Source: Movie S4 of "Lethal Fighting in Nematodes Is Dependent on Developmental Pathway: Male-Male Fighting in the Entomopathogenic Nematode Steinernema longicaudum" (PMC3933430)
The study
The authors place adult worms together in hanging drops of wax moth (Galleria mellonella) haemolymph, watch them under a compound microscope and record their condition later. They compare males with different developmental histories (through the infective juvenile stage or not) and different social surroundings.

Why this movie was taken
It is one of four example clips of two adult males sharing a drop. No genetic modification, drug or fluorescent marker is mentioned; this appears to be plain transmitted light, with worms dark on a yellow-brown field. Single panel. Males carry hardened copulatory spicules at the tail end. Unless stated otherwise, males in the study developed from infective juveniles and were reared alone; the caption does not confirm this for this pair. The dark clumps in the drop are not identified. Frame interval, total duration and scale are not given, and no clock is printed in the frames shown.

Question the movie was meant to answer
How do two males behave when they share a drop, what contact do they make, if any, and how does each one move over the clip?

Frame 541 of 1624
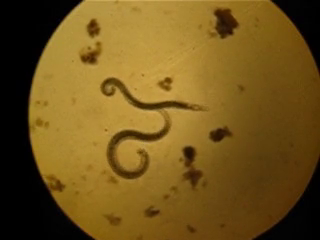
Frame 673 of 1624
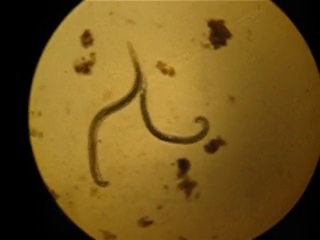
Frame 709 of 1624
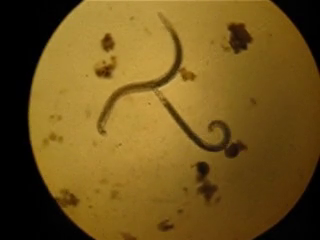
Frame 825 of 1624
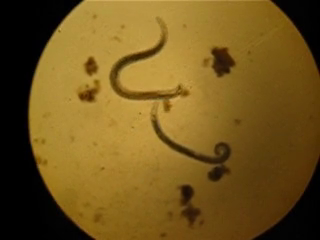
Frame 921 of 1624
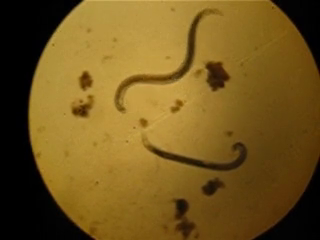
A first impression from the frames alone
The held male recovers full bending after release and only later becomes inert. Frames: after the tail hold ends near 487-490, this male winds and unwinds its tail, bends its front both ways (541), turns around (by 602), and loops its whole body (695). It is nearly still from about 741-750, makes one more tail movement near 868-907, and does not visibly move again to 1621. Knowledge: an acute mechanical block of the nervous system or body wall should show at once. Inference: the delay points to a progressive process, such as slow leakage, spreading damage near the nerve ring, a delayed effect of a transferred substance, or exhaustion after a long struggle. A delayed decline would also mean that scoring condition at the moment of release underestimates harm.

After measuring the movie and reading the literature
Freed worm's tail fights on, then stops
In one filmed fight, the losing male worm kept coiling and uncoiling its tail after a rival let go of its head, but its head end hardly bent from the start, so it had not fully recovered before it became almost still.

One animal in one fight is measured here. Touch tests, vital dye, recovery and sham-held or solitary males are missing, so cause and mechanism stay untested.

The smaller, darker male is gripped by the winner's tail at its pale head end from about frame 160-169 and freed at 487-493. The first reader's 'tail hold' is the winner's tail on the loser's head. Length and tone keep the two apart, though sorting was itself by length and tone overlaps late.

The reader is right about the back of the body. After release the tail opens four times between coils from 496 to 709, counted by eye. Posture is then almost fixed, with one further tail opening at 868-907. From 925 to 1224 the loser changes by a median 3-6 degrees per step and the winner by 13-38, with two unexplained larger loser steps. The pale tip still changes slowly.

'Full bending' is not supported. Head bend has a median of 31 degrees before the grip (13 frames) and 11 afterwards (21 frames, none above 24); the winner's is 31 (12 frames). Several measurements weaken this. The loser's head was already straight in the last two frames before the grip, at 10 and 12 degrees. The winner reads 11-23 in five frames running. Two high loser readings were dropped as failed traces. The tip bends again, 34-39 degrees, at 865-922. I therefore claim a less-bent head for some 234 frames, not a proven head paralysis.

The other films agree only in part. Delayed loss appears in S1, so in 2 of 4 events. In S1, however, the gripped rear still curls after release and sets later, which is against an immediate local deficit. In S2 the loser is nearly fixed at release with a bent head, and in S3 it is feeble.

The paper already prints the delayed decline ('gradually ceases', S1), this loser's decline ('within seconds', S4), partial paralysis, and an unclear cause of death. It scores mainly at 24 hours, so the supposed bias of scoring at release falls away. What is left as new is small: the order of loss by body region in this one male.

My best reading is partial impairment of the gripped head end with later failure of the rest (about 0.5). Exhaustion, a head simply held straight, and a transferred substance remain. Head and tail bending traced blind in many head-held, tail-held and sham-held males, with touch tests, would decide.

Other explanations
1. Head injured or head drive lost, later stillness from exhaustion after the roughly 325-frame hold, with nothing spreading: about 0.25. For: stillness follows repeated coiling. Against: 70% (26/37) of separated victims in the paper were dead at 24 h, though that is not this animal; the equally busy attacker keeps moving.
2. Head merely held straight for these frames, no local deficit, then a delayed whole-body decline as the first reader proposed: about 0.12. For: the counter-measurements at 154, 157 and 571-613. Against: 21 of 21 kept frames at or below 24 degrees through large body movements.
3. Transferred paralysing substance: about 0.08. For: delay, and some victims without visible injury. Against: nothing in the film shows transfer. Untested.
4. Quiescence or feigned death: about 0.03. For: some partly paralysed worms recover. Against: no clear response to later contacts by the victor, judged by eye.
5. Identity swap or tracking error: about 0.02, with the limits given under identity.
The reader's argument that a mechanical block should show at once does not exclude one here, because reduced head bending is present from the first free frames.

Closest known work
PMC3933430, the source, is the nearest and the only paper I opened. Same: gradual loss after release (S1 caption), decline within seconds (S4 caption), partial paralysis of varying location. Differs, and all that is left as new: in this one animal, the order by body region, with repeated tail coiling alongside reduced head bending for over 200 frames. From listings only, not opened: PMC6513111 (venom proteins Steinernema releases into insects; a lead, not a test) and PMC11765674 (lethal male combat in a wasp). Five searches returned no other study of paralysis in fighting nematodes; papers outside the open collection were not searchable.

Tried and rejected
Automatic centrelines: rejected between release and about 865 because debris, crossings and the translucent head led them to the wrong worm or cut off the tip. Head choice by paler end: unreliable, replaced by hand-placed points. Two head traces dropped (613 at 49 degrees, 676 at 104) after viewing overlays; both would have gone against my reading. With them included, a check gave p = 0.005. Half-body motility in S1-S3 split by darkness: the paler worm in S1 is less mobile late, but identity was not controlled, so not used as proof. An end swap at 553-559 was considered; the long pale straight tip and coiling other end argue against it, but the frames between are not decoded. I dropped my earlier statement that S1 mirrors this case: its gripped end was not stiff at once.

